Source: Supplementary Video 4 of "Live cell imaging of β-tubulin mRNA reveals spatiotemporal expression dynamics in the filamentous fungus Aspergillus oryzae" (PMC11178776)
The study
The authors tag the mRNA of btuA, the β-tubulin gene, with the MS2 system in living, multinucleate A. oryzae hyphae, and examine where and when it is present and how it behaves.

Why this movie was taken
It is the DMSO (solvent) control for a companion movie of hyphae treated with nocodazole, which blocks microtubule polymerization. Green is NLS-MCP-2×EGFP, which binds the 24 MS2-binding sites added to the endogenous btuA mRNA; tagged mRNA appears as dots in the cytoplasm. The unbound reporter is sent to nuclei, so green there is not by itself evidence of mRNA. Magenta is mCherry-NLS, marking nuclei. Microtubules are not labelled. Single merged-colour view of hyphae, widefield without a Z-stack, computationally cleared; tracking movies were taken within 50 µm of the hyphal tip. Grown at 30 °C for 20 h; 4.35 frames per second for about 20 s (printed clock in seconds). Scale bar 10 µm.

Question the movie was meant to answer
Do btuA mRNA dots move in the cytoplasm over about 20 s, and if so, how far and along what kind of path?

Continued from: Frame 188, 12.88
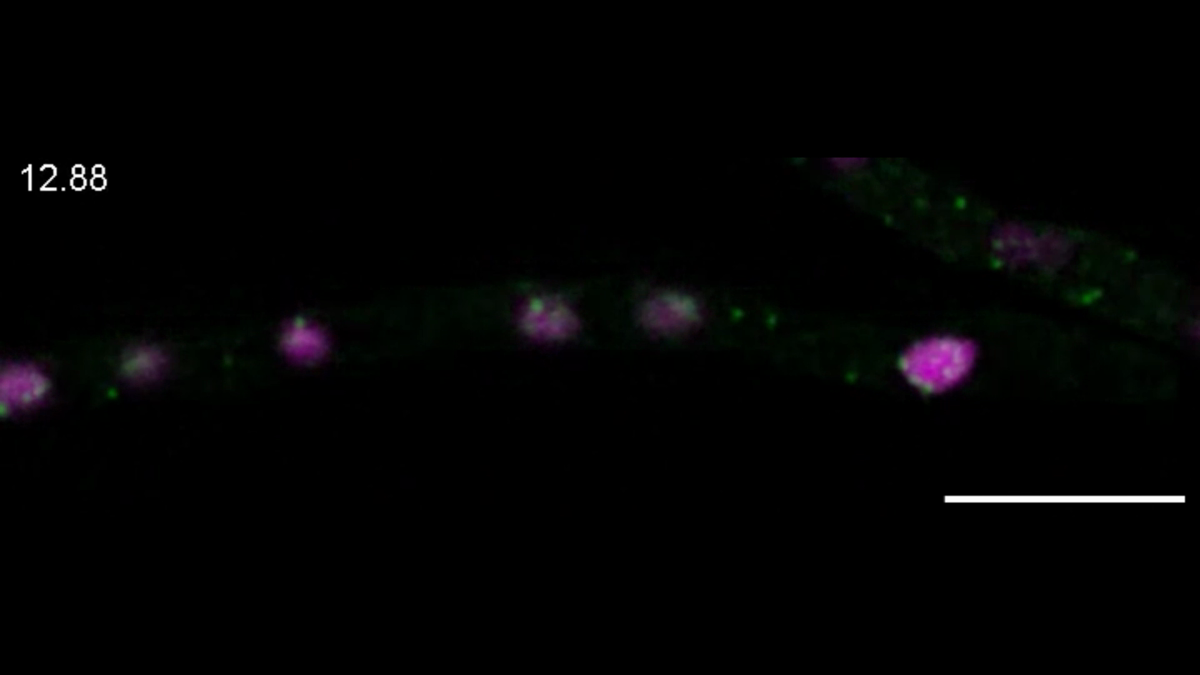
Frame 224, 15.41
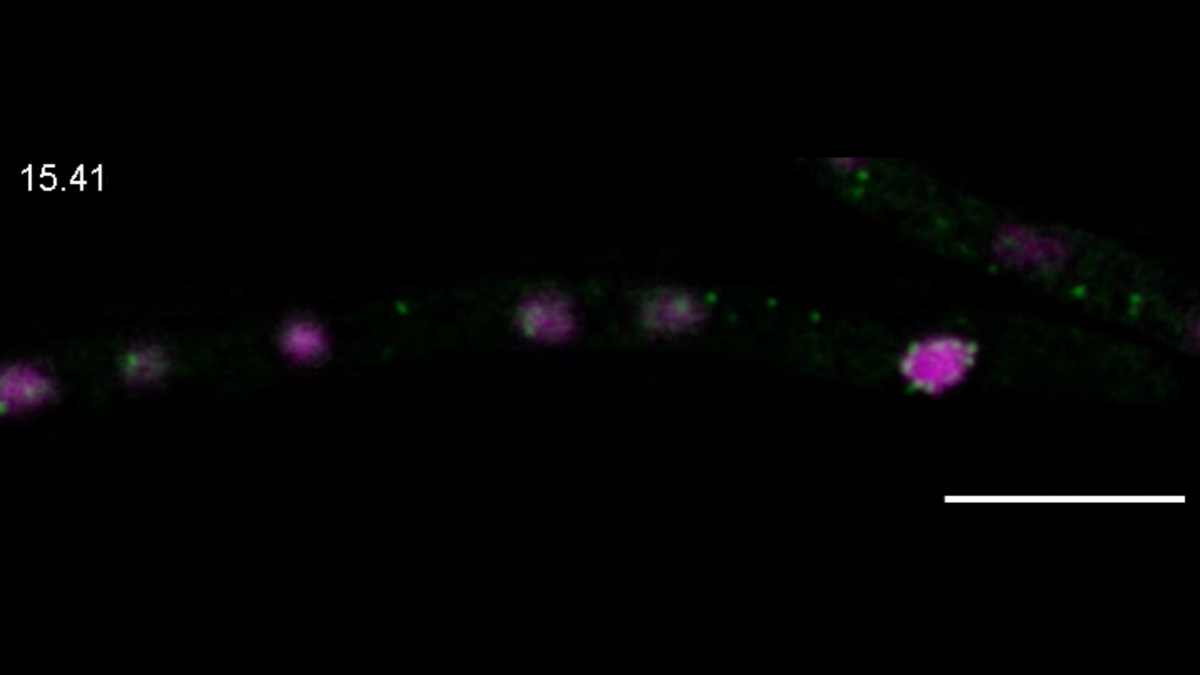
A tagged btuA mRNA particle in the longer hypha keeps running toward the tip, which strengthens the case for motor transport. From 12.88 to 15.41 s it slips past the nucleus and ends about 4 µm beyond its centre, covering 4.3 µm at a mean of 1.7 µm/s. It averages about 1.2 µm/s over its first half second at the nuclear margin, about 2 µm/s in the gap beyond, and 1.5 µm/s at the end, but single steps vary as much as this, so slowing at the nucleus is not established. Since 10.58 s it has covered nearly 9 µm in under 5 s without a visible reversal, which diffusion like that of its neighbours would hardly produce. It is probably cargo on a microtubule motor, though neither is labelled.

Bulk flow remains unlikely: a particle behind that nucleus drifts about 0.8 µm the other way, away from the tip, from 13.11 to 14.49 s before it is lost, and the nuclei hold position. Between the leading nuclei, one particle creeps across the tube, while another probably moves about 1.5 µm away from the tip.

In the neighbouring hypha, the crowded spot resolves into three puncta, then most dim and some return, probably through focus rather than decay.

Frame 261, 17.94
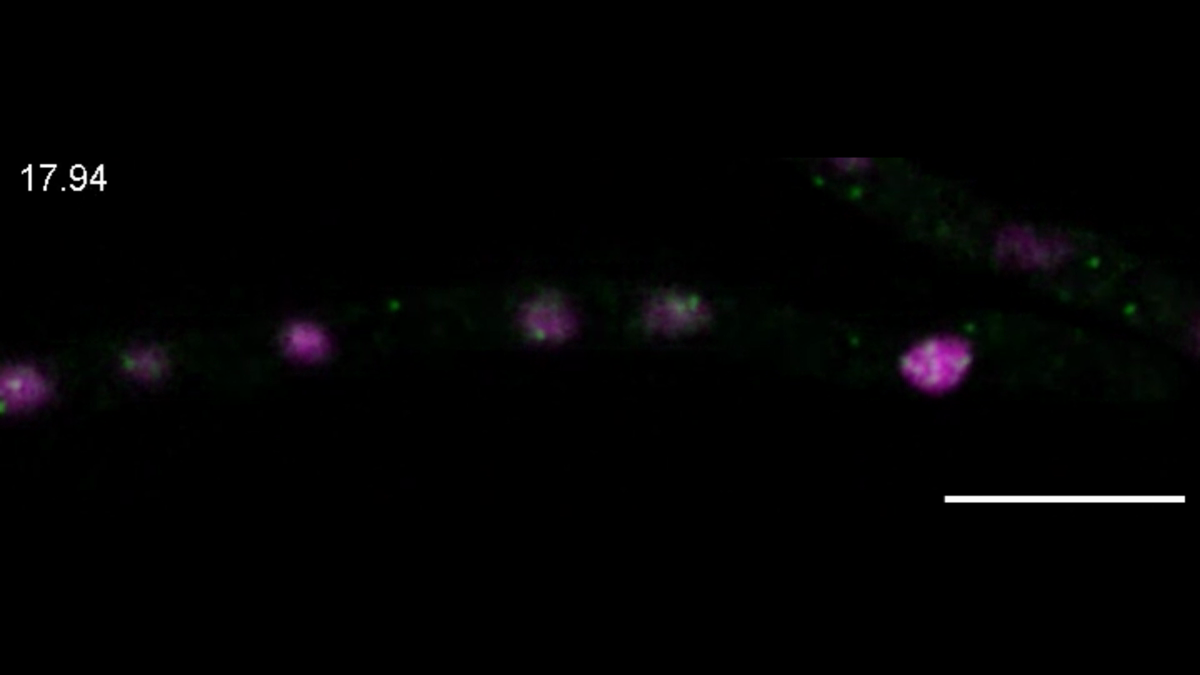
The tagged btuA mRNA particle that ran toward the tip has now stopped. From 15.41 to 17.94 s it stays within about 0.4 µm, still some 4 µm beyond the nucleus it passed, though it dims near 16.56 s. A long run followed by a prolonged stall fits release from a motor and capture by something nearby, or a motor paused on its track. Free diffusion would probably have carried it farther in 2.5 s.

Other transcripts mostly jitter. In the neighbouring hypha, the bright spot beyond the nucleus resolves into two puncta at 15.64 s; one is then lost, while the other wanders within about 0.8 µm. A pair farther along reappears as two at 16.10 s, then leaves one punctum within about half a micrometre, probably because the other left focus.

Between the longer hypha's leading nuclei, a particle may drift about 1.7 µm tipward, but it is faint and lost midway. At the leading nucleus, a punctum on the margin is last seen at 16.56 s, and one then brightens just outside, ending about 0.7 µm from the edge. Export cannot be inferred: at 15.41 and 15.87 s a faint punctum already lay outside the margin while another sat on it, so this may be a cytoplasmic particle returning to focus.

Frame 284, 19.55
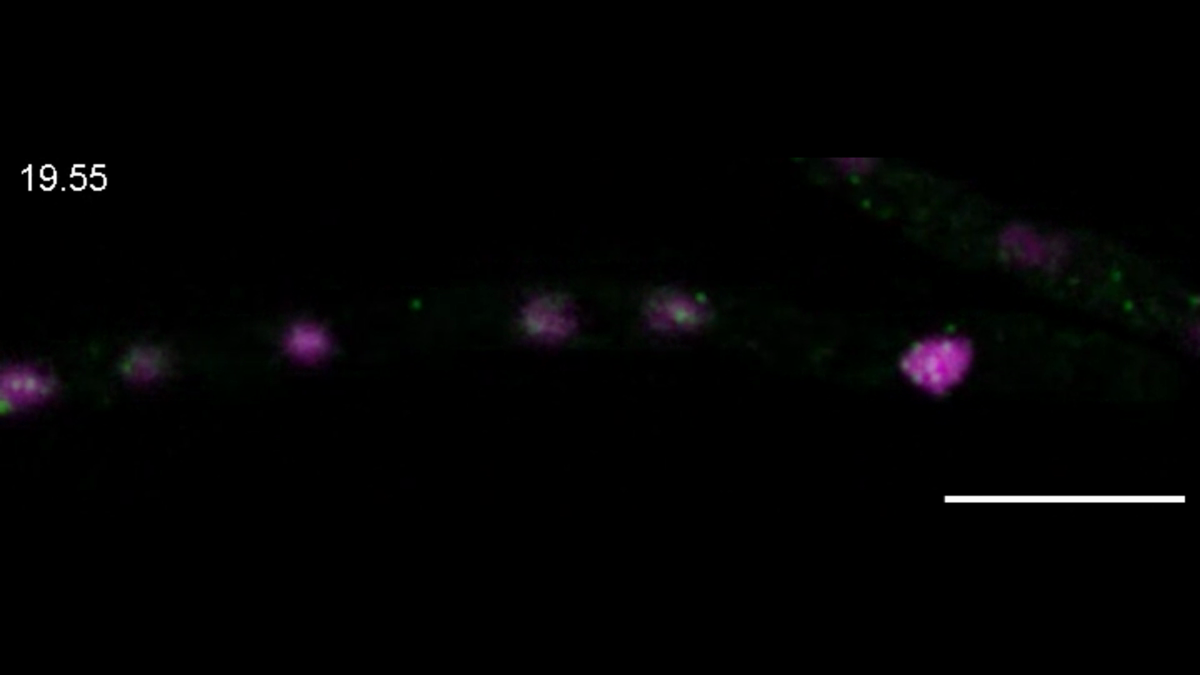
The tagged btuA mRNA particle that stalled after its run is moving toward the tip again. It slips back about 0.2 µm by 18.40 s, then covers roughly 1 µm by 19.55 s in small steps without a visible reversal. At about 1 µm/s this could be a motor resuming along its track, which fits a paused motor better than permanent capture. It is slower and shorter than the earlier run, however, so hindered diffusion could also explain it.

At the leading nucleus, the punctum outside the margin slides about 0.8 µm rearward along the nuclear surface, its distance from the edge falling from about 0.7 to 0.4 µm. This favours a cytoplasmic transcript wandering around the nucleus over one newly exported and leaving it.

In the neighbouring hypha, one particle steps about 1.3 µm away from the nucleus by 18.40 s, then mostly lingers there, though briefly lost. Its neighbour stays within about half a micrometre. Over the whole movie, most transcripts show this local wandering, while very few make long, directed runs.

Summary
In *A. oryzae* hyphae, many nuclei share one cytoplasm. They supply btuA mRNA for β-tubulin, and the transcripts can spread by diffusion, flow or motor transport. Here, with solvent alone, most tagged transcripts wandered locally for 20 s, with short steps, reversals and pauses that fit hindered diffusion with transient tethering. From 6.44 to 7.82 s, one moved about 2 µm along the neighbouring hypha's edge, then stalled beside its nucleus.

The clearest exception was in the longer hypha. One particle wandered from 4.37 s, switched near 10.6 s to a tipward run, passed a nucleus near 13 s, and ended about 4 µm beyond it by 15.41 s. It stalled until about 18 s, then advanced roughly 1 µm by 19.55 s. The longer hypha's nuclei moved by about 0.3 µm or less, the neighbour's nucleus crept about 0.6 µm over the whole movie, and nearby particles moved differently, so bulk flow is an unlikely cause. Dots often vanished and returned, and the diffuse cytoplasmic reporter faded to less than half, probably by bleaching, so loss of dots cannot be read as decay, nor their appearance as synthesis.

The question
Yes, btuA mRNA dots move, but the movie answers only partly how far and by what path. Most stay within about 0.5 to 1.5 µm over a few seconds on irregular, reversing paths (for example 1.38 to 5.29 s). One travels about 9 µm net along the hypha, at about 1.8 µm/s on average while running, with a pause (10.58 to 19.55 s). Diffusion like that of its neighbours would hardly produce this, so its length and direction favour motor transport, but it is one particle. Focus loss and crowding shorten other tracks. In the nocodazole companion movie, no traceable dot moved more than about 1.3 µm within 2.3 s. That fits a role for microtubules, but it is a single hypha with fewer traceable dots, and one run in the control is too rare for its absence there to be decisive. Microtubules are not labelled; many tracks are needed.

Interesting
First, the running mRNA changed behaviour abruptly. For about 6 s it stepped tipward and back about equally often and netted only 1.6 µm; then, within about 0.2 s, it began a nearly 9 µm run without a visible reversal. Capture by a motor or a passing endosome could do this. Confidence is fairly high for the switch, low for the cause. Imaging mRNA with labelled endosomes and microtubules, and in the Aohok1 disruptant, whose endosomes do not move (PMC5693997), would test it.

Second, a bright punctum sits at the margin of the rearmost nucleus from the first to the last frame, shifting by no more than about 0.2 µm along it. It could be a tethered transcript, a transcription site or an aggregate of reporter. Its persistence is clear, though it is cut by the image edge; its identity is not. Two-colour btuA FISH, a strain lacking MS2 sites and transcription inhibition would separate these.

Third, the probable apical region beyond the leading nucleus shows no lasting bright puncta, although mRNAs lie behind it. Transcripts may rarely enter it, or may be out of focus. In *A. oryzae*, FISH found α-amylase mRNA excluded from the nucleus-free tip but actin mRNA concentrated there (PMC7536267), so either pattern is possible for btuA. Puncta do occur near the end of the hypha in the nocodazole movie. Confidence is low; Z-stacks and FISH across many tips would test it.

